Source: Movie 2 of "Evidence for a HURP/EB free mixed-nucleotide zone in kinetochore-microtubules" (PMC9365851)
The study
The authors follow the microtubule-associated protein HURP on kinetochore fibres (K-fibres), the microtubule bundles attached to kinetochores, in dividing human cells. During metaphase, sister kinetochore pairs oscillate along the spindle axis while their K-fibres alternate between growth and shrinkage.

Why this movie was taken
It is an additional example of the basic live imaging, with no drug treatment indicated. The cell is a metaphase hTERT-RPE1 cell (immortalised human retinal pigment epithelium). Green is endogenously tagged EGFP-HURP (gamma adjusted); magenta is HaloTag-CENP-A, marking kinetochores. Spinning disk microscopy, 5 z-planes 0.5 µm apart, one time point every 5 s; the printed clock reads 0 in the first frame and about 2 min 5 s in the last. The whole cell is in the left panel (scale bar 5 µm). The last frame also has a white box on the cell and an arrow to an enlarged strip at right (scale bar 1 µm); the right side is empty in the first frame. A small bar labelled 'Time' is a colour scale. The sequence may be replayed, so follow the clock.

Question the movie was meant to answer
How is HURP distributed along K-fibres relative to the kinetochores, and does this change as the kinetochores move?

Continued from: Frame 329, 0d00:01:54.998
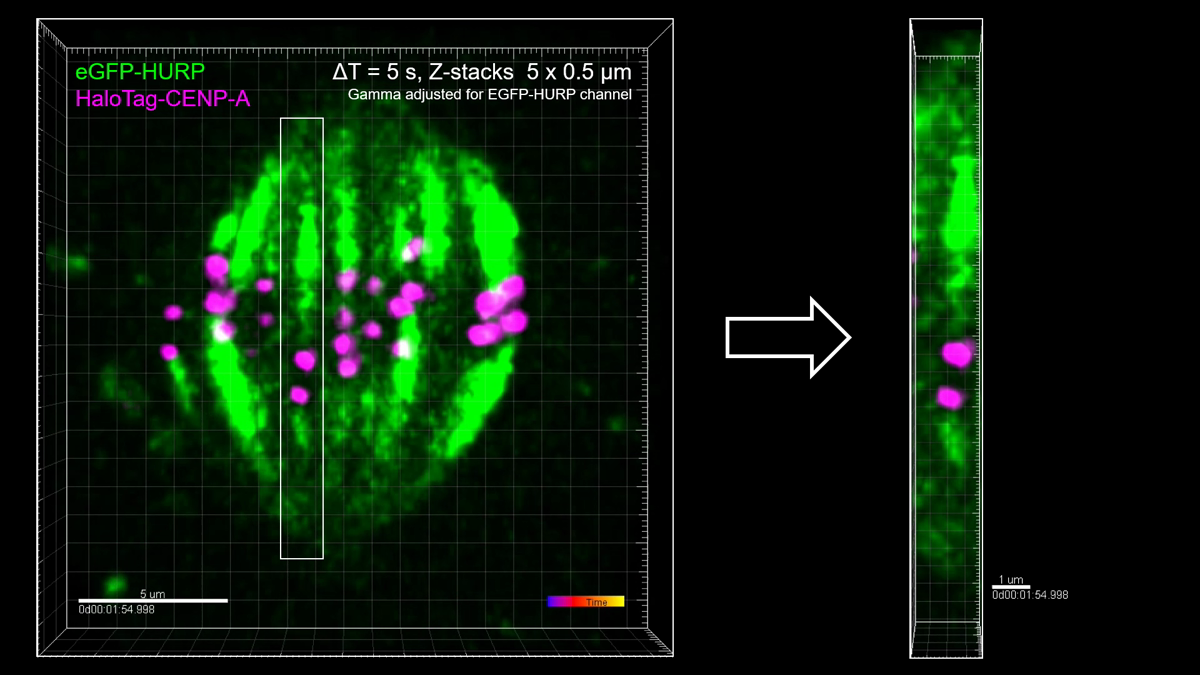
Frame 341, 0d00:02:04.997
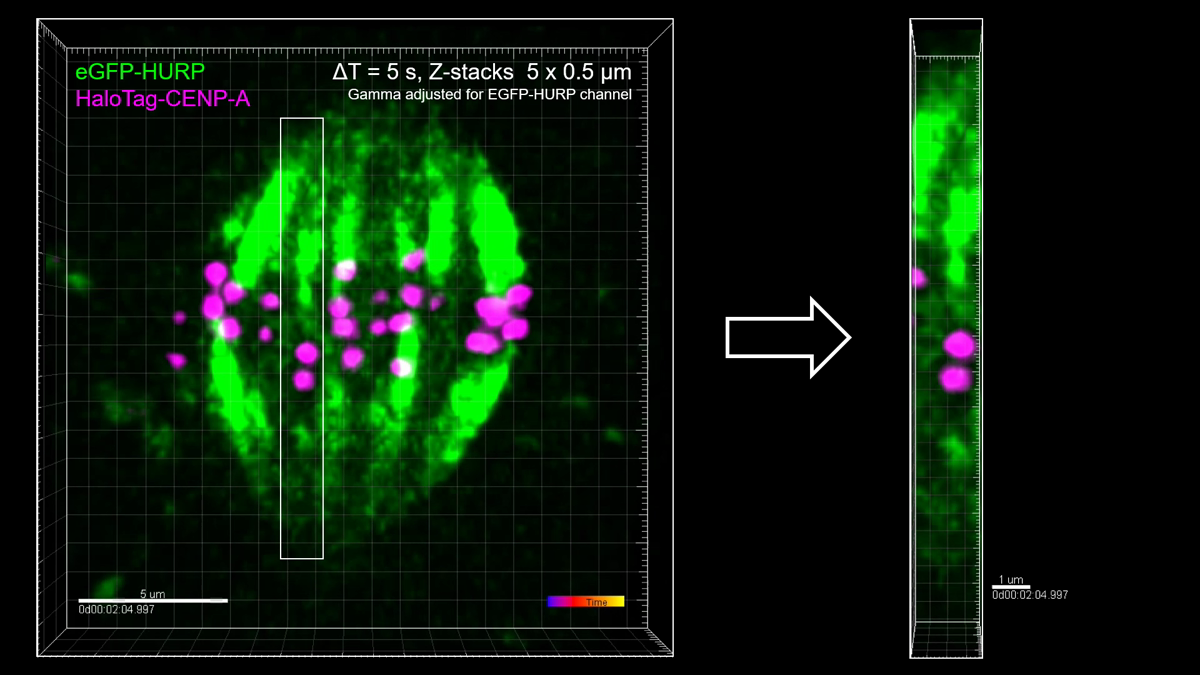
The isolated pair has now clearly reversed, confirming the turn that was barely measurable at 115 s. Its lower sister again turns first, backing off about 0.4 µm in 5 s and then only about 0.15 µm, while the upper one shifts about 0.15 µm in each step. Spacing falls from about 1.2 to 0.9 µm, so centromere recoil probably powers the fast start; the smaller joint movement would fit shrinkage of the upper K-fibre beginning.

The gap below widens by about 0.9 µm, more than that sister travels, because the lower stripe's near end has receded poleward by roughly 0.3 µm, partly perhaps through flux and partly through HURP loss or tilt. Above, the former lone spot now joins the stripe, supporting gradual filling of older lattice, although simultaneous poleward dimming also fits tilt. About 1.5 µm beside the upper kinetochore stays HURP-poor.

Right of centre, a lower kinetochore moves another 0.65 µm alongside HURP that may belong to a neighbouring fibre. Overall, HURP marks K-fibre regions that kinetochores approach and leave; whether it promotes reversal remains untested here.

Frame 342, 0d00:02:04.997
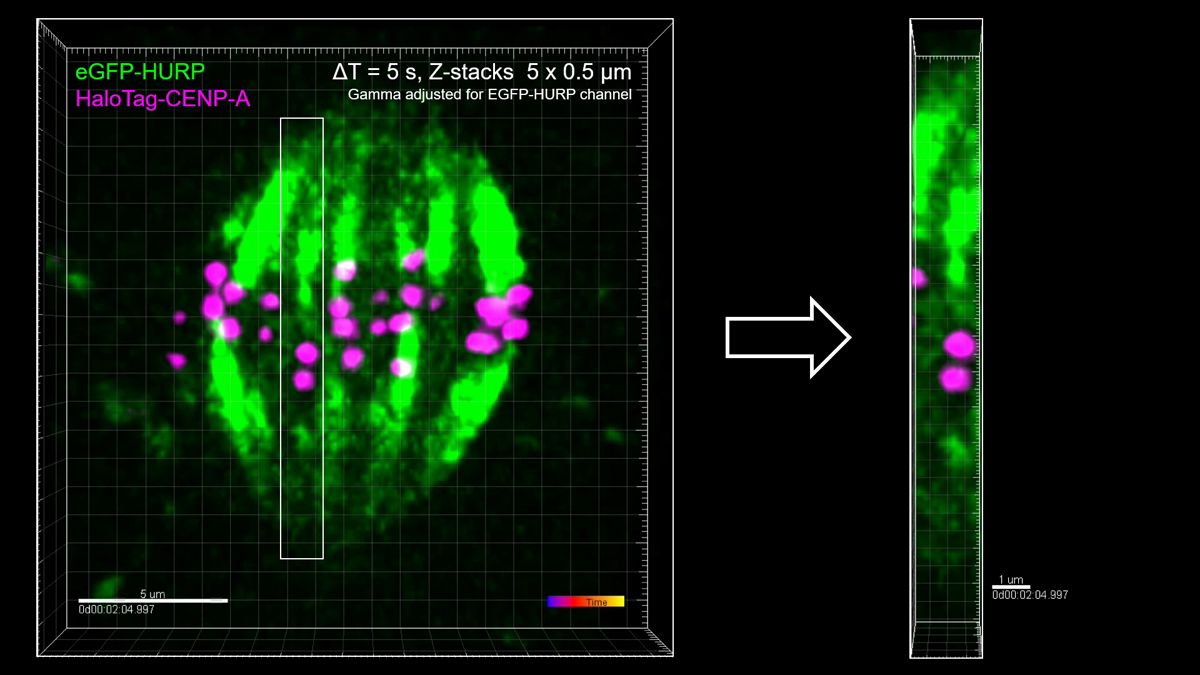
The system has not advanced: the clock still reads 2 min 5 s and every kinetochore and HURP stripe is unchanged, so this is the last time point held on screen. The stillness is not a pause in oscillation and says nothing about whether the isolated pair completed its new stroke toward the upper pole.

The held state does show a limit on reading direction from HURP. The isolated pair has just reversed, yet HURP-poor stretches of well over 1 µm lie beside both sisters. The upper gap is probably lattice added during the last stroke, while the lower one combines about 0.6 µm of new growth with poleward retreat of that stripe's end, through flux, HURP loss or fibre tilt. A gap therefore probably reflects a K-fibre's recent history more than its present growth or shrinkage, and direction has to come from kinetochore movement.

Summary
Metaphase sister kinetochores oscillate because the leading sister's K-fibre shortens while its partner's grows. The boxed pair moved toward the lower pole from 0 to 30 s, the upper pole from about 35 to 70 s, and the lower pole again from 80 to 110 s, then turned again by 125 s. Other pairs moved in the opposite direction at the same times, so this was not spindle drift. The centromere stretched to about 1.25-1.45 µm late in strokes and relaxed to about 0.8-1.05 µm after the leading sister turned first. HURP stripes did not follow kinetochores away from the pole; some ends instead slipped poleward, in places at about 1 µm/min, close to K-fibre flux in this cell line (PMC9364240). HURP-poor stretches, probably newly added lattice, opened behind trailing sisters and reached about 1.7 µm by 25 s and over 2 µm by 105 s. Leading sisters crossed such stretches while HURP also appeared to advance toward them, by roughly 0.6 µm, and met HURP at about 10, 65 and 90-110 s. Contact often preceded slowing or reversal, but it did not enforce it: one leading kinetochore pushed the stripe's end back by about 1 µm over 20 s. The second playthrough enlarged the same events and added no new ones.

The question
The movie answers this largely, and most clearly for the kinetochore-proximal stripe ends. HURP occupies a limited stretch of each K-fibre, and its distance from the kinetochore changes with movement. It touches or overlaps leading kinetochores late in a stroke (25 s, lower sister), while trailing kinetochores leave it behind (25 s, arrow above; 100-105 s). The sides exchange roles between 25 and 80 s. HURP within about 1.5 µm of the boxed pair's lower kinetochore rose while that sister led, fell while it trailed and rose again when it led. Part of that rise is simply the kinetochore reaching the stripe, but the lower stripe also brightened between 0 and 15 s, consistent with HURP building up on a shrinking fibre. Just after reversal, however, gaps can lie beside both sisters (125 s), so HURP position reflects recent history as well as direction. Tubulin addition and loss were not imaged, fibres may tilt out of the 2-2.5 µm volume, and gamma adjustment makes brightness only a rough guide. Whether HURP controls switching is unanswered.

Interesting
First, the leading sister turned first in all three recorded reversals of the boxed pair, and also in the right-of-centre pair at about 30-35 and 70-75 s. Centromere tension may help rescue the shrinking K-fibre, with HURP contact contributing. In HeLa cells, though, the trailing sister turns first in about a third of reversals, which argues against a simple tension threshold (PMC4764575). I am fairly confident of the order at 5 s resolution, but not of the cause. Faster imaging with a growth marker such as EB1, with HURP depleted or mislocalised, could separate tension from HURP.

Second, new lattice stayed HURP-poor for at least 15 s, yet HURP later reappeared on lattice ahead of leading kinetochores (by 60 s above, 80-90 s below), and a spot beyond the stripe tip broadened and joined it between 105 and 125 s. In HeLa cells HURP recovers after bleaching with a half-time of about 25 s (PMC10361663), so exchange could refill such lattice within a stroke. HURP may load slowly or recognise a property of older lattice. Confidence is modest because of tilt and noisy signal at 40-55 s. Photobleaching HURP with photoactivated tubulin on the same fibre would test it.

Third, the kinetochore cluster at the spindle's right edge moved little beside thick, persistent HURP stripes. Denser HURP might dampen oscillation, but spindle geometry or unresolved crowding could explain this. Confidence is low; tracking pairs in full volumes across HURP levels would test it.

